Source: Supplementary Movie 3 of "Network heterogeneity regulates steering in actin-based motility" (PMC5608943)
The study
The authors print micropatterns coated with a nucleation-promoting factor (GST-pWA) on passivated glass, add purified proteins, film the branched actin networks that grow from them, and test with a mathematical model what sets growth rate and direction. There are no cells.

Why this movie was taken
It compares two physically separate networks grown at different distances from each other. Each nucleation bar is 3 × 15 µm. From the text and the visible gaps, the left panel shows two bars 25 µm apart and the right panel two bars 6 µm apart. The thin chamber is about 4.5 µm high, so growth is nearly flat. The standard mix contains actin (6 µM, 5% Alexa-568 labelled), profilin, Arp2/3 complex and capping protein. Grey level reports labelled actin. The printed clock runs from 0 to 60 min over 31 frames, about 2 min apart; networks are already present at 0 min. No scale bar is visible.

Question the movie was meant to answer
Does the spacing between two neighbouring nucleation bars affect how their actin networks grow?

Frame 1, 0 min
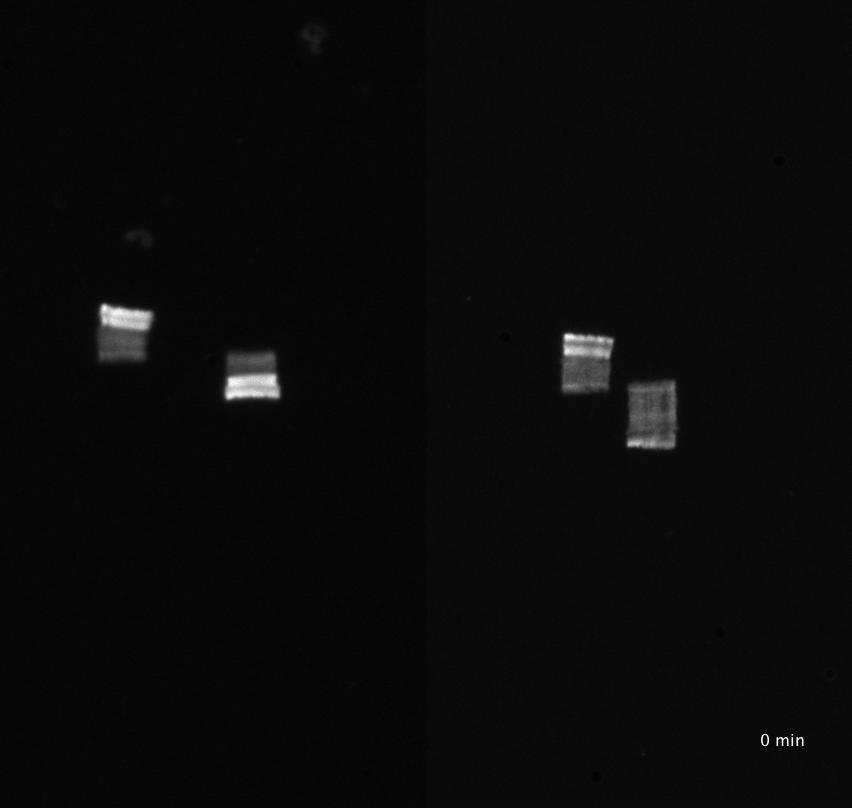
Four branched actin networks are growing from printed bars of GST-pWA, with no cells involved. The pWA activates Arp2/3 complex, which starts new filaments as branches on existing ones. Profilin-actin feeds barbed ends at the bar, and capping protein soon stops each filament, keeping branches short and the meshwork stiff. Because actin is added at the pattern, older network is pushed outward, so each network is a record of its own assembly, with the oldest actin farthest from the bar.

The two networks of a pair do not touch but draw on the same soluble proteins. The experiment asks whether neighbours 6 µm apart affect each other's growth more than neighbours 25 µm apart, for instance by depleting monomer locally. A network fed unevenly across its width should grow unevenly and curve.

At 0 min all four are compact, nearly straight blocks about one bar wide. In each pair they overlap in height only along a strip about one bar thick, so the bars probably lie there, with the partners growing in opposite directions. Three carry a dense actin band at the far end and the fourth only a thin dense rim, suggesting that early assembly was denser. No clear bending towards or away from a neighbour shows yet.

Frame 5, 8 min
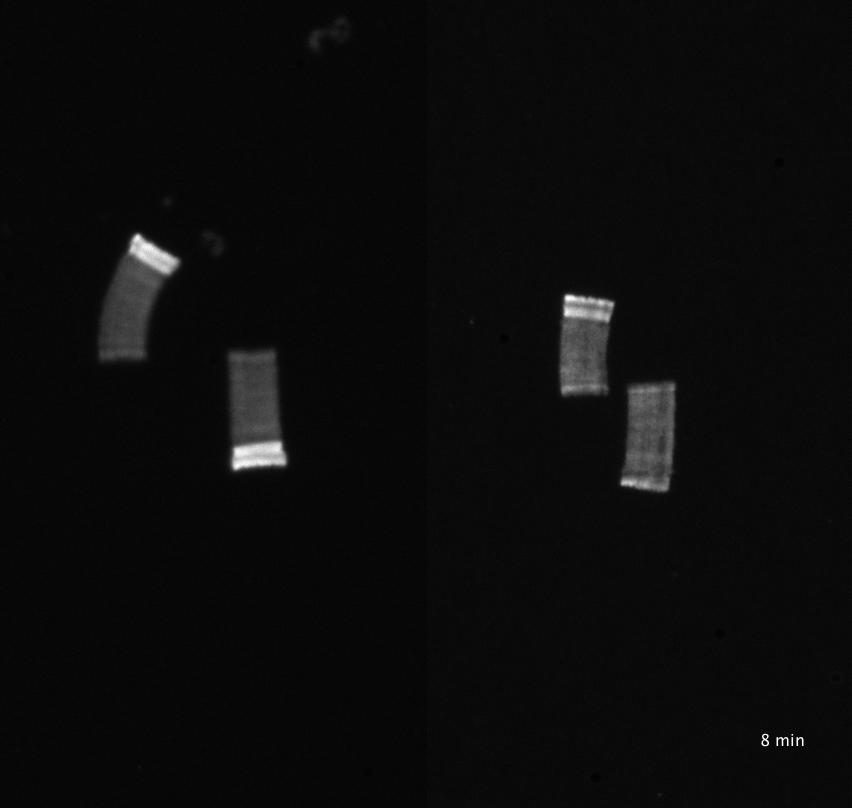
All four networks lengthen steadily by inserting actin at their fixed bars, and partners grow in opposite directions, as inferred earlier. The old dense bands ride outward with little change in thickness, so the new material lies between them and the bars.

Using the 15 µm bar as a ruler, both distant networks gain about 21–22 µm in 8 min, while the close ones gain only about 12–13 µm. Probably two close bars act as one larger sink, lowering profilin-actin around both. The meshwork laid down behind the dense band also drifts in opposite senses: about 10% fainter in the distant pair, but about 5–15% brighter in the close pair. Slower elongation with little change in branching would leave more actin per micrometre, so density may be a result of slow growth rather than its cause. In this type of assay, denser bars gave denser, faster networks (PMC6417862). Brightness cannot be compared directly between panels, because their display scaling may differ.

The close networks turn by only a few degrees toward their partner's side. The strongest bend belongs to one distant network, whose tip goes from about 10° to about 30° toward its partner's side while that partner leans slightly away. Uneven pWA coating or nucleation across the bar could explain this; a single-bar network in a companion movie also curves with no neighbour in view. Curvature is therefore not clear evidence of crosstalk.

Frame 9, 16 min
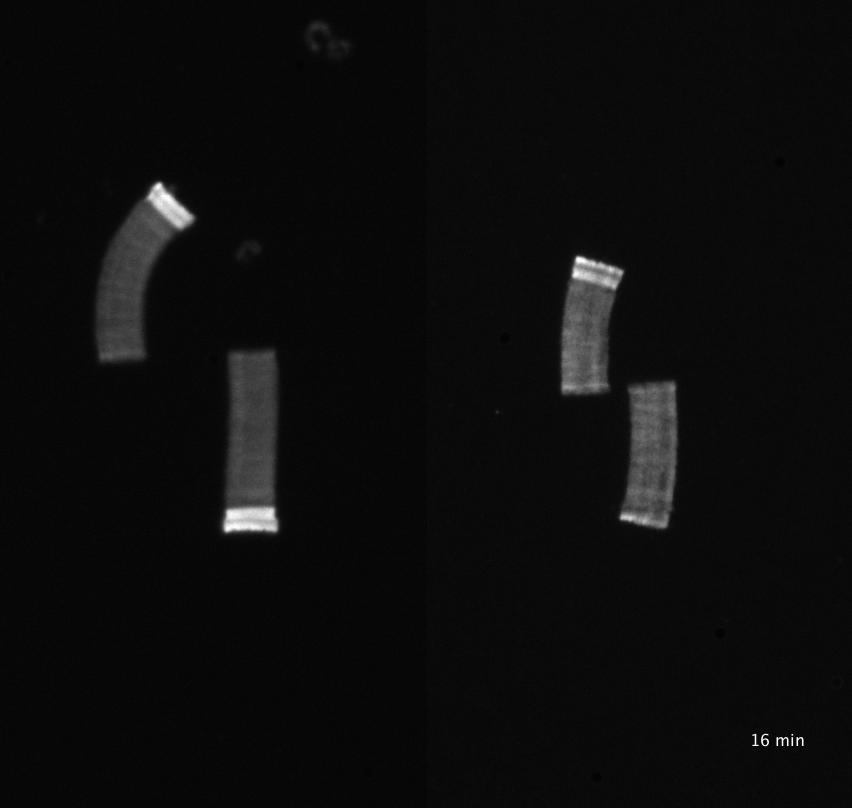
All four networks keep inserting actin at their bars, and the spacing difference persists. The distant pair gains about 17–20 µm in 8 min, against about 11 µm for each close network. Both pairs are slightly slower than before, perhaps because soluble actin or branching components are being drawn down, but the lower close-pair rate still fits two neighbouring sinks sharing monomer. Higher network density remains an alternative.

All four tips now rotate toward the partner's side. The distant network that leaned away earlier has swung back by roughly 5°, so that lean was not a lasting growth direction. Its strongly bent partner turns only another 10–15°, less per micrometre than before, so its early asymmetry has weakened. One close network turns about 10° more; across a 15 µm bar, that means its outer edge added some 2–3 µm more actin than its facing edge. Its partner barely turns further, so spacing so far shows more clearly in speed than in curvature.

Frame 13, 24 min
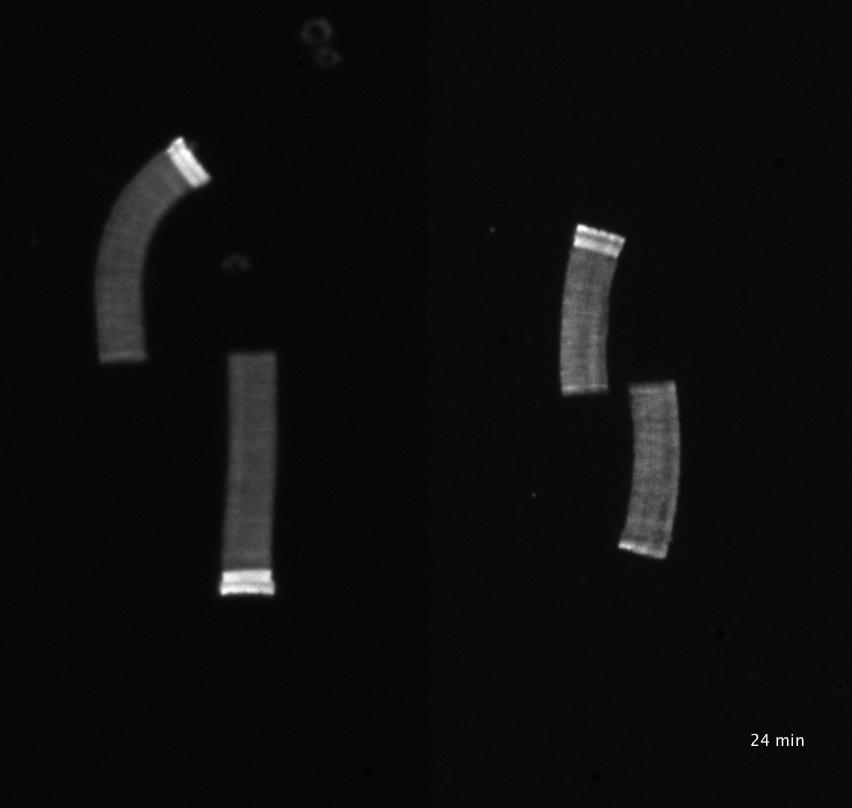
The strongly bent distant network now stores and releases elastic strain while its bar keeps inserting actin. Between 16 and 18 min its old end advances by less than 1 µm, although about 3 µm of network is added; its flank bows outward by some 2.5 µm and it leaves its bar leaning outward. By 20 min the flank has flattened and the end has jumped about 7 µm, more than insertion at the earlier rate supplies. Probably the old end stuck briefly to a chamber wall and then slipped, though no anchor is visible. In similar thin chambers, networks rise from the pattern, meet the roof and bend over (PMC6417862), so contact with the walls is likely.

Spacing still separates the pairs by speed. The distant networks gain about 17 and 19 µm in 8 min, while each close network gains only about 9–10 µm, as a lasting local shortage of monomer around the close bars would predict.

The bent distant network ends the interval turned about 9° further, but that angle now mixes uneven growth with bending. The close networks turn by a few degrees at most. If shared monomer alone steered growth, the close pair should have kept curving, so uneven nucleation along each bar probably contributes as well.

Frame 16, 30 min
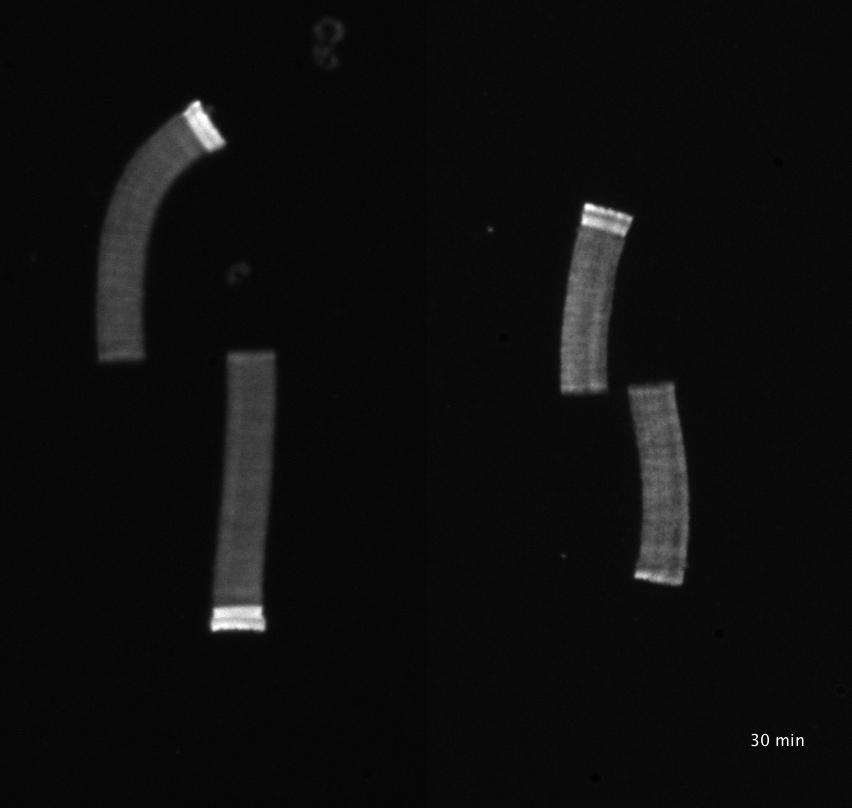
All four networks keep adding actin at their fixed bars, and close spacing still goes with slower growth. Each distant network gains about 12 µm in 6 min, while the close ones gain roughly 7 and 8–9 µm. The close pair shows no clear further slowing, so any drain on the soluble pool must be mild.

The strongly bent distant network repeats its bend and release. From 24 to 26 min its old end advances only about 1.5 µm, turns about 7° and its flank bows outward by some 2 µm; by 28 min the end has sprung forward about 8 µm and turned back by as much. Repeated stalls and jumps suggest that its old end sticks and slips.

One close network reverses its lean. It now leaves its bar pointing slightly away from its partner's side, and its tip has swung outward by about 5 µm and turned back by about 6°, nearly all of it between 26 and 30 min. Its own curve hardly changes, so the body swings as a unit. If growth did this, the facing edge added some 1.5 µm more actin than the outer edge, the opposite of what simple monomer competition predicts; the sudden swing fits a pivot at the bar at least as well. Its partner's tip angle barely changes. Steering therefore remains variable, while the speed difference persists.

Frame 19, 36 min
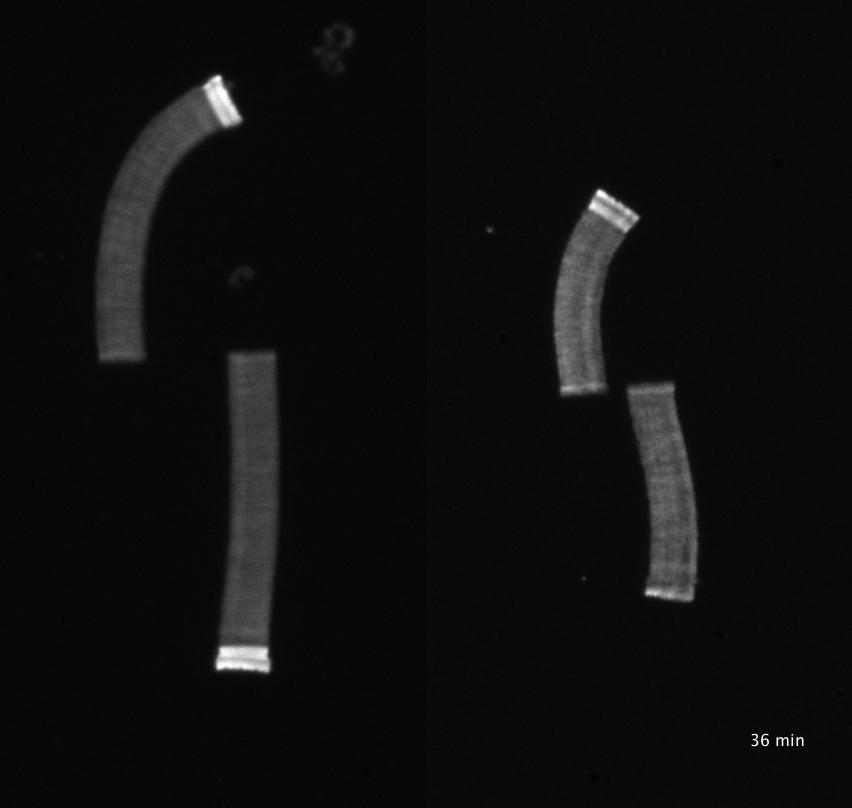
The close network that had barely turned lately now also bends within its existing meshwork, as the strongly bent distant one did earlier. Its tip turns about 18° toward its partner's side and its flank bulges outward, while its old end advances less and less, by under 1 µm in the last 2 min. The sharpened curve lies in actin already well away from the bar, whereas the roughly 4 µm added lies next to it. A likely cause is mechanical: insertion keeps pushing while the old tip meets drag or sticks to the surface, so the network flexes, although no anchor is visible. The new network added per minute also falls in this interval, as resistance to the pushing meshwork would predict.

Its partner gains about 5–6 µm and keeps shifting outward with its tip angle unchanged. The distant networks gain about 11 and 11–13 µm, so the spacing-linked speed difference persists. One of them also leans slightly outward from its bar, so outward lean is not specific to close neighbours.

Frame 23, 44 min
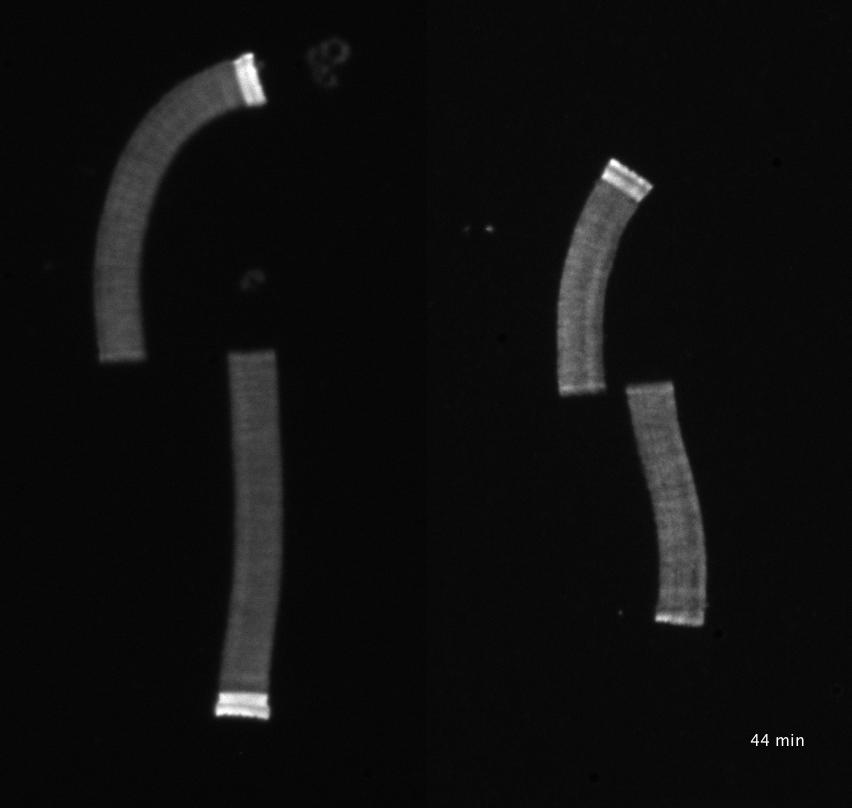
The sharply bent close network springs partly straight, supporting the idea that its old end had been held back while the bar kept inserting actin. Its tip advances about 5 µm in the first 2 min, then only about as far again over the next 6 min. Its outward bulge flattens, while the tip stays tilted at almost the same angle. Such a jump is too fast for assembly at the earlier rate, so the cross-branched meshwork probably stored elastic strain and released it as a sticking point gave way, although no anchor is visible. The curve at 36 min, and the small gain measured then, were therefore partly temporary.

Insertion itself looks steady. The distant networks gain about 13 and 15 µm in 8 min, against roughly 8 and 10 µm for the close ones, the latter figure including this recoil. The other close network still leans outward. The strongly bent distant network turns about 11° more toward its partner's side, equal to nearly 3 µm extra on its outer edge if growth caused it. Speed still tracks spacing better than curvature does.

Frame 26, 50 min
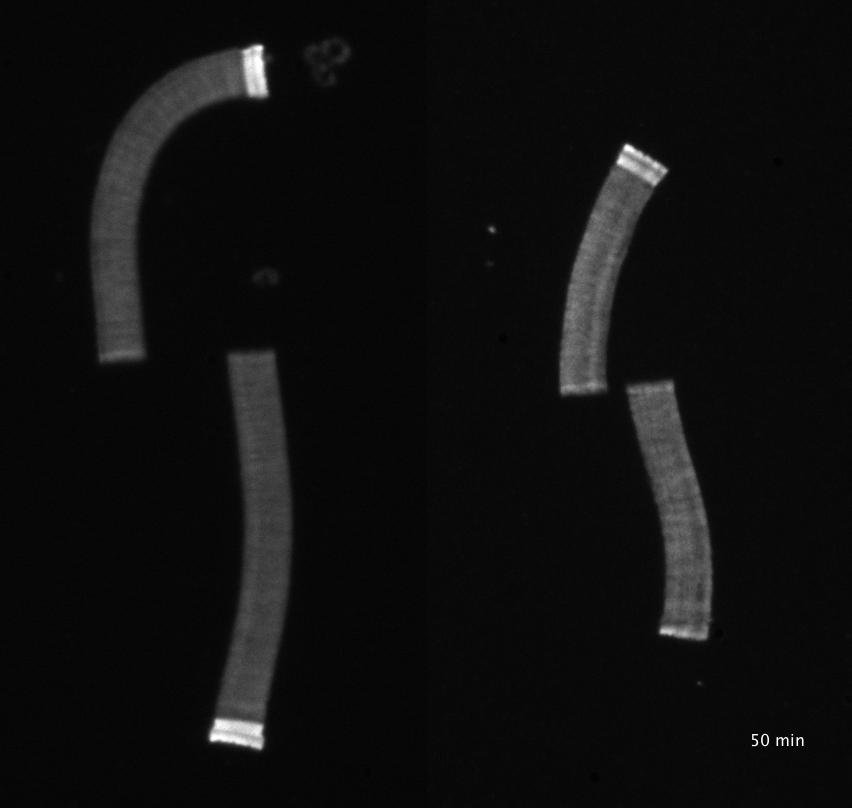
Assembly continues at all four bars, but both distant networks now bow outward as whole bodies. The strongly bent one adds about 8–9 µm along its curved axis, yet its tip moves only about 3 µm, mostly in the first 2 min, then stays nearly in place while pivoting about 10° more toward its partner's side. Its flank swells outward, so the old end is probably held by drag or adhesion while insertion pushes from behind. No anchor is visible, and uneven growth may still contribute.

Its partner gains about 10 µm and arches too: it leaves its bar leaning further outward while its tip turns about 5° the other way. A network this long should flex more easily under modest drag.

The bent close network straightens further, with its tip angle almost unchanged. Both close networks add only about 5–6 µm, so spacing still tracks speed. The distant pair's bowing shows that tip angles, and the edge-growth differences I derived from them, mix steering with elastic bending.

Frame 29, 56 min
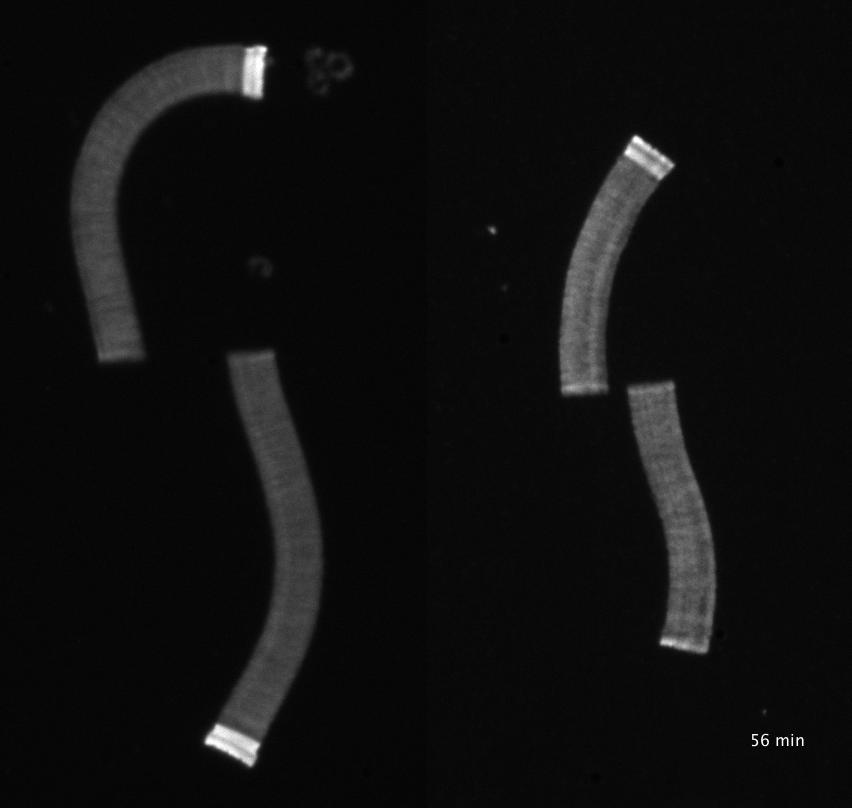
Bending now takes up most of the new length in the distant pair, because their bars keep inserting actin while their old ends scarcely move. The less bent network gains about 8–9 µm along its axis but its tip advances only about 4 µm. Each 2 min the tip moves less while the flank bulges faster, ending about 9 µm further outward with the tip turned nearly 20° more toward its partner's side. This acceleration resembles buckling: once curved, a long network yields more easily to compression.

Its partner's old end moves by less than 0.5 µm in 6 min yet turns about 12°, while its flank swells about 6 µm as roughly 9–10 µm of network is added. An end that pivots almost on the spot looks pinned; viscous drag alone should let it creep forward, so local adhesion to a chamber wall is the better guess. No anchor is visible. The shorter close networks gain only about 3–4 µm and keep nearly the same shape.

Close spacing still goes with slower growth, but both pairs have slowed since the early intervals, consistent with a widening zone of local depletion or, in the distant pair, resistance at the tips. The distant pair's late curvature says little about monomer competition.

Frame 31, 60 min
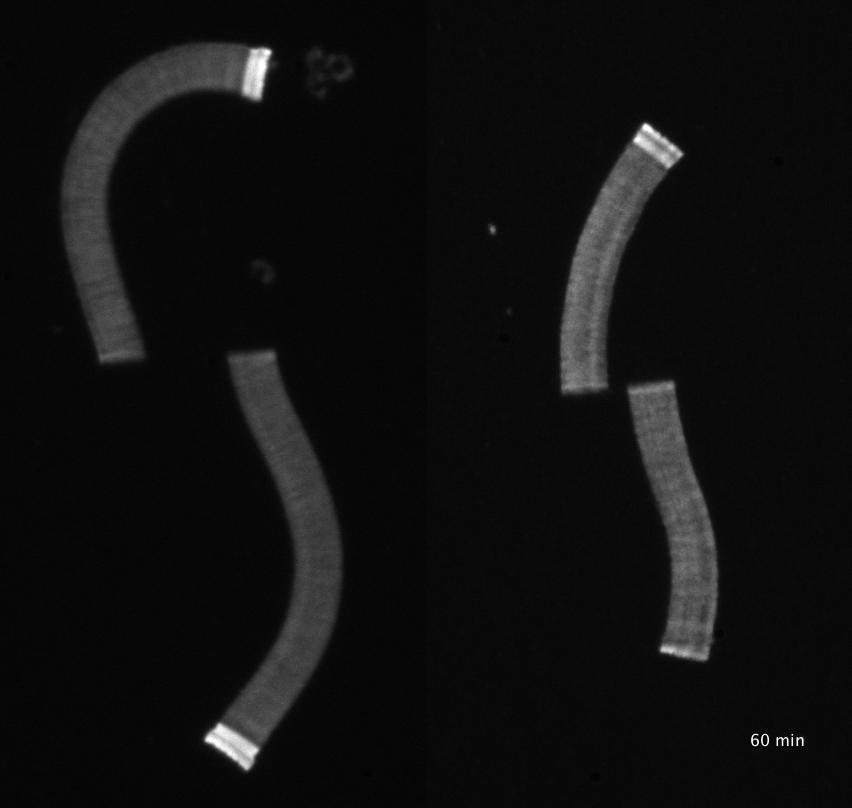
The distant networks keep converting insertion at their bars into bending. Each adds roughly 5–6 µm in 4 min, while their old ends shift by less than 1 µm and pivot about 7–8°. The less bent one bulges outward nearly 4 µm in the first 2 min, then about 2.5 µm, so the acceleration noted earlier has ended. Slowing still fits buckling, in which sideways deflection typically rises steeply at first and then less per micrometre added. Pinning of the old ends remains a guess.

The close pair nearly keeps its shape. One tip advances about 5 µm with little lasting turn, perhaps partly by elastic straightening, since its axis lengthens only 3.5–4 µm; the other advances about 2.5 µm. Tip advance therefore no longer reflects growth: by tips the close pair would seem faster, yet along the curved axis it still adds only about 3–4 µm against 5–6 µm. The accumulated record agrees, with the distant networks reaching about 135–140 µm and the close ones just under 90 µm. Close spacing goes with slower growth, consistent with shared monomer depletion, though one pair per spacing cannot exclude other differences, and the late bends are not a clean sign of crosstalk.

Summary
Four actin networks grow by insertion at fixed bars, where GST-pWA activates Arp2/3 complex, profilin-actin elongates the branches and capping protein keeps them short. New meshwork pushes older actin outward, so the dense bands or rim assembled before 0 min stay at the far ends, and the fine banding laid down along each network keeps its spacing. From 0 to 16 min the distant networks lengthen at about 2.5 µm/min and the close ones at about 1.5 µm/min. By 44–60 min both rates have fallen by nearly half, to about 1.4 and 0.7 µm/min. The pool may not be drained as a whole: in this type of assay it far exceeds the network actin (PMC6417862). A widening local depletion zone or growing mechanical resistance is a better guess. By 60 min the distant networks reach about 135–140 µm and the close ones just under 90 µm. Elastic bending intrudes early. The strongly bent distant network stalls, bows and springs forward at 16–20 and again at 24–28 min, and one close network does so at 30–38 min. From 46 min one distant end, and from about 52 min the other, almost stops while its bar keeps inserting, so both bow strongly outward.

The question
Partly. In this comparison, growth is slower at close spacing: the close networks lengthen at about 60% of the distant rate early and about half late. The 0, 16 and 36 min frames show this best, before the distant pair's strongest bowing. The close networks were slightly longer at 0 min, so a later start cannot explain it. Two neighbouring sinks sharing profilin-actin is a plausible cause; in a companion movie of single bars, wider bars also grow more slowly. Denser meshwork alone is a weaker explanation, since denser bars grew faster elsewhere (PMC6417862) and density may instead rise because growth is slow. Chamber differences remain possible, with one pair per spacing and no single bar in this movie. An effect on direction is not shown. All tips finish turned toward the partner's side, yet the strongest turning is in the distant pair (16 and 60 min), it mixes steering with elastic bending, and single-bar networks in companion movies curve too.

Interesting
1. Networks bend, stall and spring forward (16–20, 24–28 and 30–38 min), and the longest ones later bow with their ends nearly fixed (50 to 60 min). Ends that pivot on the spot suggest pinning to a chamber wall rather than viscous drag alone. I am fairly confident of elastic bending, less so of its cause. Faster filming of the jumps, changing chamber height or passivation, and cutting a tip free would test it.

2. Dense end bands keep their thickness and sharp edges for 60 min. Disassembly there is probably slow, as expected without cofilin, and the sharp edge suggests an abrupt early change in assembly, such as a fall in branching density or the network meeting the chamber roof. The persistence is clear, the cause uncertain. Filming from mixing with labelled Arp2/3 complex and actin, or varying chamber height, would help.

3. Lengthwise streaks run through the close networks, clearest at 36 and 60 min, and in one of them keep the same pattern from bar to tip. They are probably traces of uneven pWA or nucleation along the bar, which is printed as rows of spots; a companion movie shows similar streaks running straight out of the bars. Uneven density along a bar is known to steer such networks (PMC6417862), and companion movies show half-dense bars curving, but whether these streaks steer growth here is untested. Fluorescent pWA, imaged before growth, could be compared with streak position and turning.

